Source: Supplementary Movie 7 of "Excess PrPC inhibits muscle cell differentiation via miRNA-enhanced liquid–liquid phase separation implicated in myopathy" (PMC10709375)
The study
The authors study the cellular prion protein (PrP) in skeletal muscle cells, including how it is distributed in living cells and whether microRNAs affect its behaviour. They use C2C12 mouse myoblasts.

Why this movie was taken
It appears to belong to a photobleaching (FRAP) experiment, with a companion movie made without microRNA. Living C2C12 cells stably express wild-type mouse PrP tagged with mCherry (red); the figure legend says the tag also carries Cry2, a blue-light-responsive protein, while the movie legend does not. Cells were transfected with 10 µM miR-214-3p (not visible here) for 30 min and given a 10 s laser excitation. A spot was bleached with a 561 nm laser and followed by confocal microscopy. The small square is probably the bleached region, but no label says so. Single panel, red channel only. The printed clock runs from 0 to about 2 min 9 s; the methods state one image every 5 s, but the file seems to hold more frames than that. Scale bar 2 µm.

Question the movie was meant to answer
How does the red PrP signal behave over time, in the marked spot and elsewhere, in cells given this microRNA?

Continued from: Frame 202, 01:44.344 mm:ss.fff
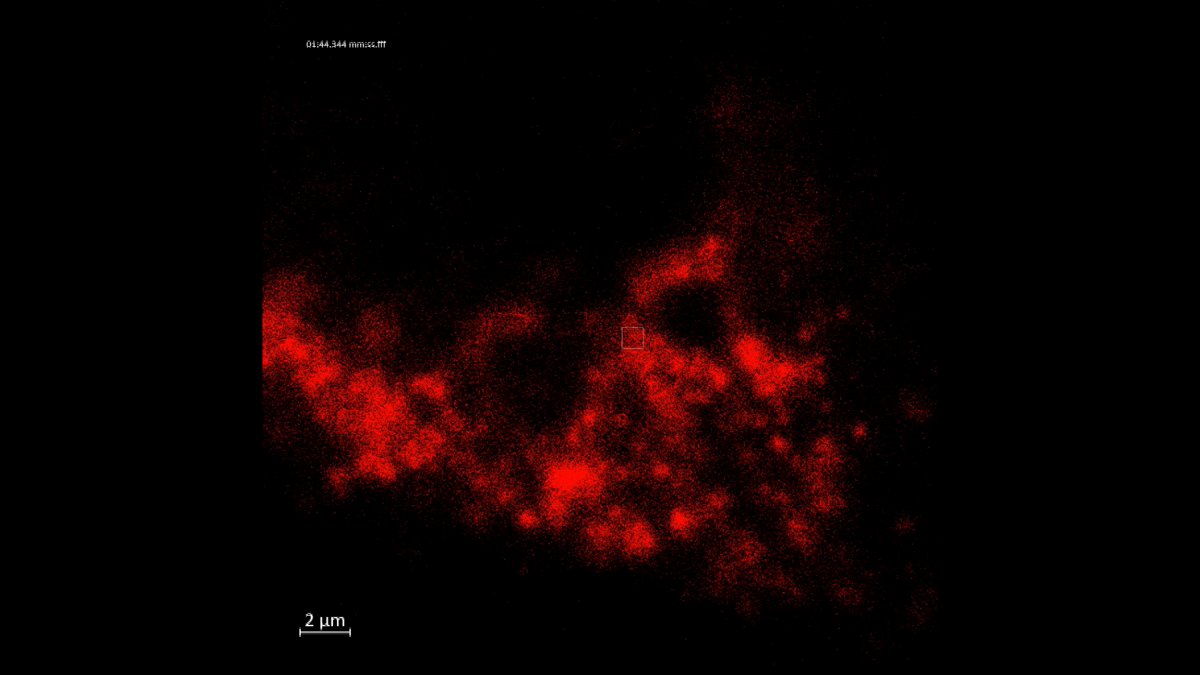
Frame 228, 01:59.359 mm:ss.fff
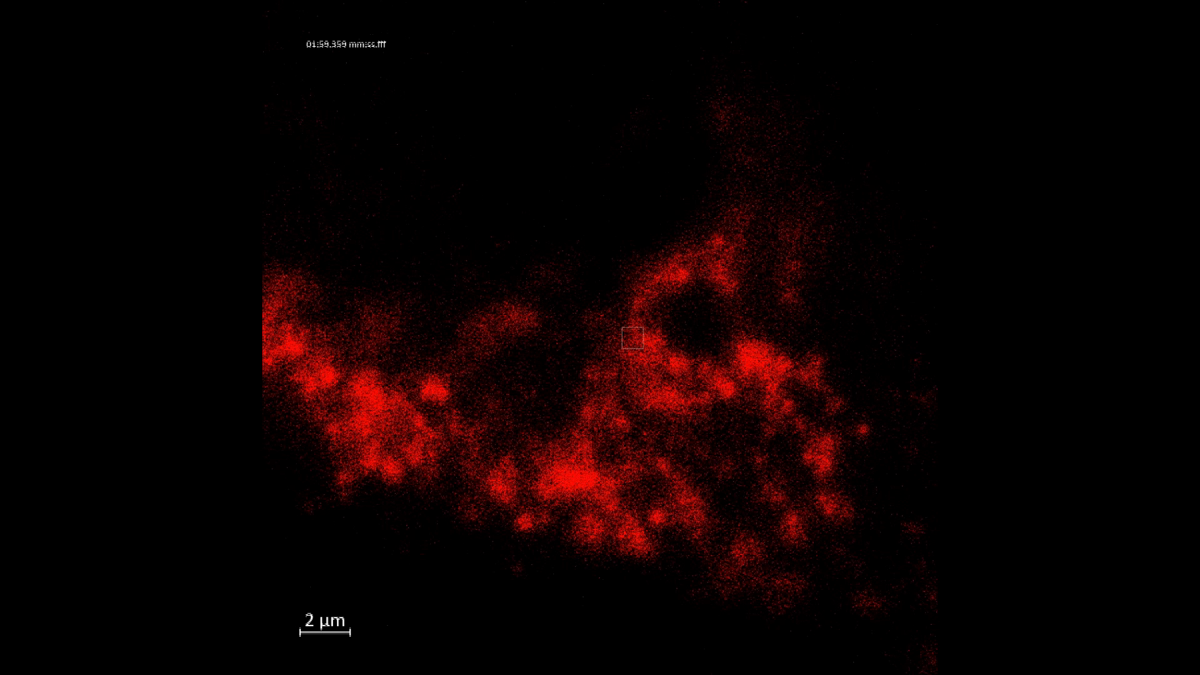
Tagged PrP drains steadily from the marked spot: its signal slips from about 57% of the starting level to 50% at 1:54 and 47% at 1:59, while bright PrP sits against the edge beside the oval. The spot's far side loses most, as the oval's PrP rim slides off it. This fits PrP bodies brushing past better than steady exchange, though the spot no longer reliably holds the bleached cluster.

Transport continues. A margin punctum that had barely moved now travels about 0.9 µm toward the large PrP mass, always in one direction, dimming as it goes. A more peripheral punctum approaches a neighbouring mass and is no longer distinct by 1:59, perhaps docking, fusing or leaving focus. A third, near the outer edge, hardly moves, arguing against stage drift and suggesting tethering.

The large PrP-poor area keeps roughly its size and stays nearly empty, so its clearing was no passing flicker. The oval lengthens again, so its shrinkage was not lasting, and PrP-poor gaps widen somewhat between peripheral bodies. Excluded organelles or vacuoles are probably shifting among vesicle clusters, although changing focus could contribute.

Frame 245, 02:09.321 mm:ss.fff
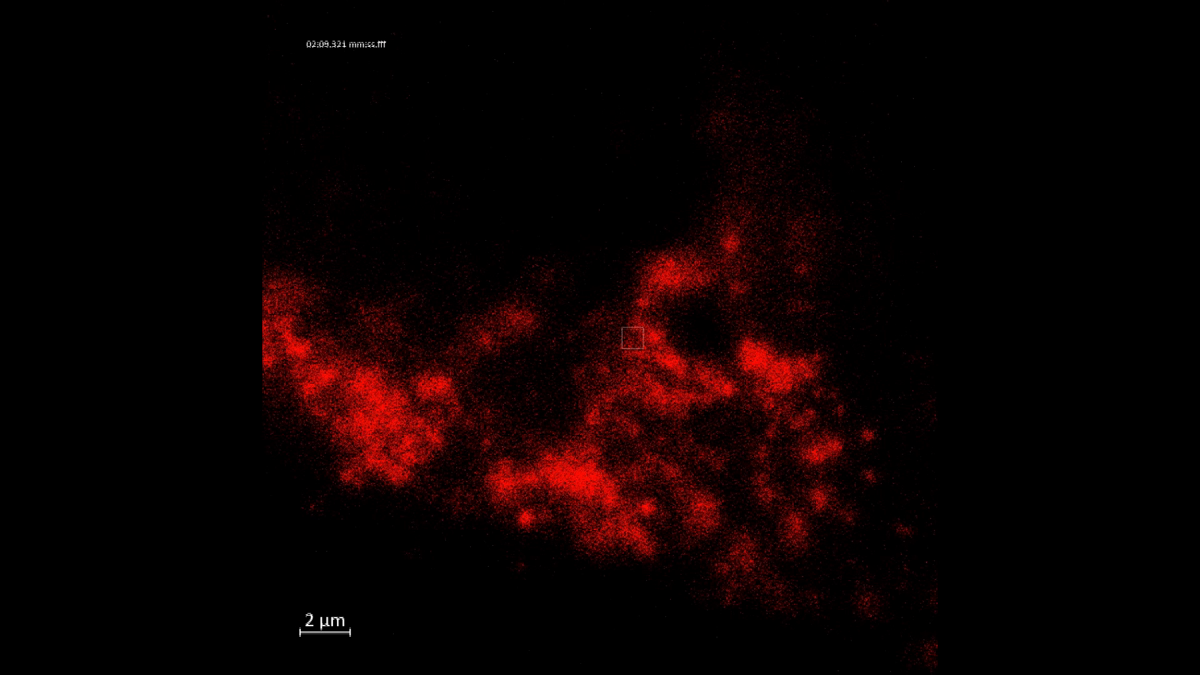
Tagged PrP ends the recording without a sustained return to the marked spot: the signal falls by 2:04 and stays weak at 2:09, although bright PrP lines the oval next to it. The earlier rises therefore came and went, as expected from structures brushing past. Over about two minutes, local exchange looks slow, but drifting material and acquisition bleaching prevent a reliable mobile fraction.

Around the spot, the hazy rim resolves into discrete bodies along one side of the oval and a compact mass on another, while its far side thins. The large mass joins a neighbouring body into an elongated structure about 5 µm long without rounding, which suits vesicle clustering or a gel-like assembly.

Toward the periphery, a punctum first distinct beside a mass at 2:04 moves outward about 0.6 µm by 2:09, probably budding or separating cargo, while a margin punctum hardly moves. Whether miR-214-3p influences any of this requires the no-microRNA movie.

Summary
In this C2C12 myoblast, tagged PrP occupies puncta and irregular masses amid a dimmer pool, as expected if much of it lies in endosomes, lysosomes or Golgi, although condensates or gels are possible. The cluster at the square falls to 43% of its starting signal by 4.6 s, consistent with bleaching. It reaches 56% at 24 s, sinks to 36% at 1:04–1:09, rises to 63% by 1:29 as a PrP band crosses the square, and ends at 39% as that band slides away.

Meanwhile, PrP structures keep reorganising. Masses join at 44–49 s, loosen by 59 s and form an elongated body about 5 µm long by 2:09, without rounding up. From 59 s to 1:29, some puncta travel 1.5–3 µm, probably carried by motors. PrP borders a persistent PrP-poor oval, and a larger PrP-poor area, more than 3 µm across, clears between about 1:00 and 1:40. Total signal falls by about a quarter, probably partly through acquisition bleaching.

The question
The movie answers this partly. PrP in the marked spot loses its signal between 0 and 4.6 s and shows no sustained recovery; its two rises both reverse and coincide with PrP structures at or across its edge. Elsewhere PrP remains clustered, but its structures move, join and separate. Little rapid exchange is evident, although drifting structures and general fading could mask slow recovery, so no reliable mobile fraction follows. In the companion movie without microRNA, the spot behaves differently: it falls to about 50%, regains about 70% within 26 s and climbs to 83% by 2:06. The contrast would fit slower PrP exchange with miR-214-3p. Yet each condition is one cell, the spots lie in different surroundings and the microRNA is unseen, so it cannot be attributed. Even good whole-spot recovery would not prove a liquid, since classical FRAP also recovers for proteins on clustered binding sites (PMC9758202).

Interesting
First, PrP is excluded from an oval about 2–3 µm wide throughout and from the larger area that clears later. The oval could be a swollen endosome or vacuole with PrP in its membrane; the larger area could be a vacuole or the nuclear edge entering the plane. The exclusion is clear, the identities uncertain. Z-stacks with a DNA stain, Rab5, Rab7, LAMP1 and lipid-droplet markers, plus dextran uptake, would test this.

Second, some puncta make directed runs and pauses while large masses only creep, one by about 1–2 µm over two minutes, suggesting a motile carrier pool beside a tethered one. I am fairly confident of the directed movement, less so of the carrier. Faster imaging with labelled microtubules and endosomes, before and after nocodazole, would test it.

Third, masses join and loosen without rounding, suggesting vesicle clusters or a gel rather than freely relaxing droplets. Confidence is low because focus and overlap matter. Correlative electron microscopy would look for membranes, and half-cluster bleaching, with a Cry2-free tag and control microRNA, would separate internal mixing from outside exchange and tag effects.

